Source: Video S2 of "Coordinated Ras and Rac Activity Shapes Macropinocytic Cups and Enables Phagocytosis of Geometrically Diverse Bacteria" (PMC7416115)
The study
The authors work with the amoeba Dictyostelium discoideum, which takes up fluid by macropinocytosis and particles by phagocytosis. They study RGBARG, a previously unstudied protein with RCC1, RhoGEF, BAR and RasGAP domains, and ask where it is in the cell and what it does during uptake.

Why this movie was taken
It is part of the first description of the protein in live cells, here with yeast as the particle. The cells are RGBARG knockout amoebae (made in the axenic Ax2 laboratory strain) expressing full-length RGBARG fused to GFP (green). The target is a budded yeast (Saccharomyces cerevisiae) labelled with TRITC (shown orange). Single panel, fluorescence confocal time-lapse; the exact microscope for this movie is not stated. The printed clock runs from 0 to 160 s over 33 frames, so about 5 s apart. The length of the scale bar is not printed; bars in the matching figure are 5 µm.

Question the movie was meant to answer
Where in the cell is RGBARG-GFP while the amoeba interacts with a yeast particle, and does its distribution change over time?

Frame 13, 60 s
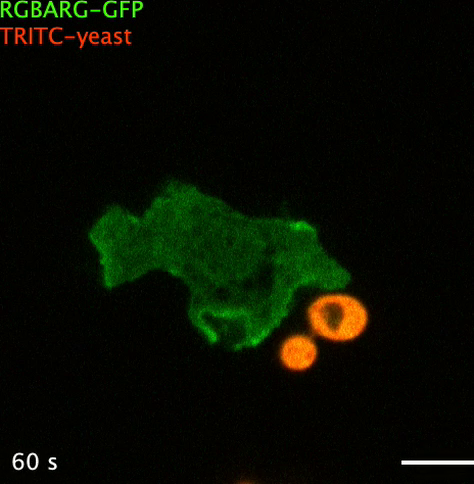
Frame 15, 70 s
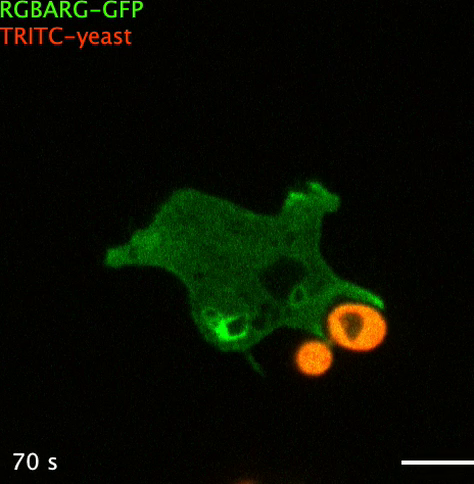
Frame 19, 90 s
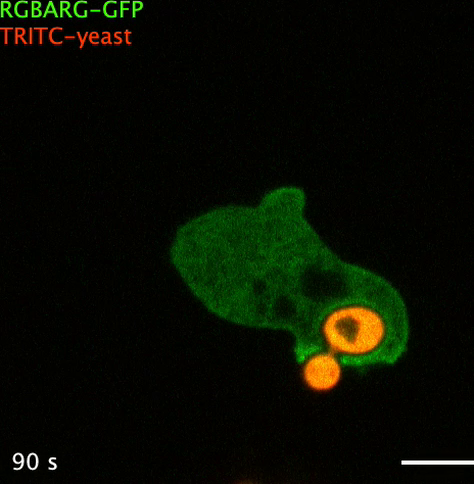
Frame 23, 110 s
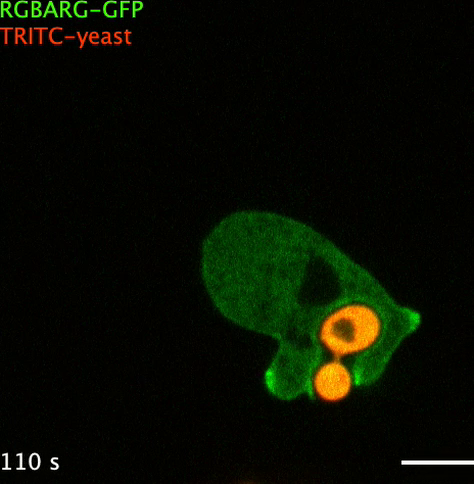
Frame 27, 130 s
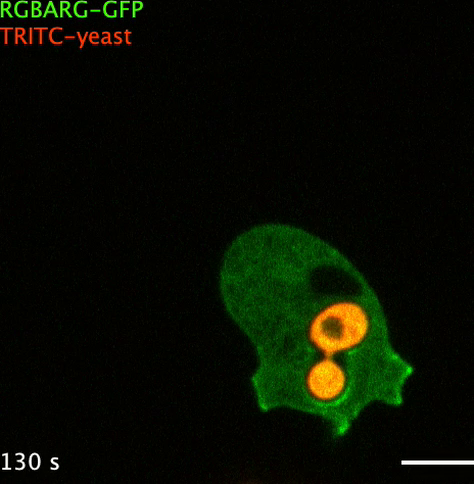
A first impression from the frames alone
Two RGBARG pools in one cup: intense at the lips, weaker but sustained along the interior. Seen: from about 75 s RGBARG-GFP is brightest at the advancing rim, while a thinner, weaker line follows the whole mother lobe. The edge of the large vacuole and the smooth rear cortex show little. Inference: a protein with both RhoGEF and RasGAP domains might promote Rac activity at the rim and restrict Ras. GAP on the interior, where active Ras is expected, raises the question of whether its activity differs between the two zones.

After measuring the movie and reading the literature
RGBARG is strong at cup lips, weaker inside
In the one yeast uptake filmed here, RGBARG-GFP is brightest at the moving lips of the cup and forms a weaker line along the cup's inside, as the source paper itself states and, for cups that take up fluid, measures.

What cannot be tested comes first. The movie is one cell, one uptake and one plane, with no membrane marker and no Ras or Rac reporter. It can show where the signal is bright, not how densely membrane is covered or where the enzyme works.

Within that limit the observation is confirmed. In 9 of 9 frames from 80 to 120 s the brighter lip exceeds the cup plateau (142-213 against 99-119 grey levels). Both lips exceed it in 6 of 6 frames from 90 to 115 s; at 80 s one lip piece is below it and at 85 s one lip equals it. The interior line is 1.26-1.57 times neighbouring cytosol in 9 of 9 frames, against 1.07-1.11 for smooth rear membrane in four sampled frames, although single rear sectors overlap. The vacuole edge is 0.99-1.09. The first frame named, 75 s, is weak at 1.14.

The line is not yeast light: a dim gap separates them and red is low at the line, and it fades to cytosol level round the same in-focus yeast by 140-150 s.

The order repeats in fluid uptake in 7 of 8 frames of one cup in Video S1 and by eye in Video S3. It does not need yeast.

The paper already reports it, citing this movie and printing it as Figure 1D. Figure 4 scans many cups beside a uniform membrane protein and tests the domains; Figure 5 shows that RacG sharpens the rim bias. The nearest other paper finds active Ras across the whole cup on budded yeast.

The interpretation is partly supported. Rac promotion at the rim and restriction of the Ras interior are the authors' own model; Figure 3 shows that active Rac normally reaches beyond active Ras and that this shrinks without RGBARG. The GAP domain works in vitro, but GEF activity is left open and activity by zone is untested. One protein with graded recruitment is enough; two pools are not shown.

One detail was not found in the text: the mother lobe loses the line before the bud. The difference excludes zero at 130-140 s, and the bud half away from closure still holds 1.31-1.38, but it is absent at 115-125 s and unresolved at 145 s. It is 1 of 1 event, cause untested. Overall: real, expected, already published.

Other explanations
(1) Yeast bleed-through or glare makes the line: about 2%; gap, low red, and loss after uptake speak against it. (2) Thin or doubled membrane in the optical section explains much of the lip excess in this movie: about 30%, not testable here; cAR1-GFP near 1 in Figures 4D and 5J argues against it as the whole cause, in the cups those figures scan. (3) Interior equals ordinary membrane: about 5%; above rear in 9 of 9 frames by the far-side ratio, though single rear sectors overlap. (4) Focus drift explains the fade: about 5%; yeast size and edge sharpness are stable. (5) Two molecular pools with different GAP/GEF activity: about 10%, untested. These overlap and do not sum to one.

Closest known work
Nearest: PMC7416115 (opened), the source: the same event and the same statement; nothing of the core finding is left as new, only the order of loss between lobes and the untested activity by zone. Nearest other: PMC3022777 (passages opened): active Ras over the entire phagocytic cup membrane including the base, in Dictyostelium with budded yeast; same particle, different protein. PMC10806400 (passages opened): IqgC RasGAP at cups; cites RGBARG as rim-enriched. PMC7614961 (passages opened): PIP3 domains and RGBARG mutants, no RGBARG localisation in those passages. PMC5154761: abstract only. PMC4374526: opened, no passage matched my search words, so not used.

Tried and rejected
Lip value of a check (1.8-3.0 times rear) pooled the brightest edge pixels near the yeast, including other protrusions; replaced by the lip-only test of a check, which gave smaller contrasts and the two exceptions in frames 17-18. First mmc2 base measurement misplaced the base in the dark notch; replaced by hand-placed points, which fit the picture but were chosen by eye. Decile profile gave lip/centre 1.19-1.90 in frames 16-24 but 1.00 in frame 25, where the cup counts as closed; it is meaningless for 31-33, where gaps are dim cytosol or vacuole, as are the 'gaps' in a check for 31-32. Far-side mother value after frame 26 is lowered by the vacuole; re-measured without it. The rear reference of a check rises to 90-102 in frames 31-33, outside the range used. Displayed green inside the yeast rises from 104 to 146; cause unknown, and it moves opposite to the fading line.

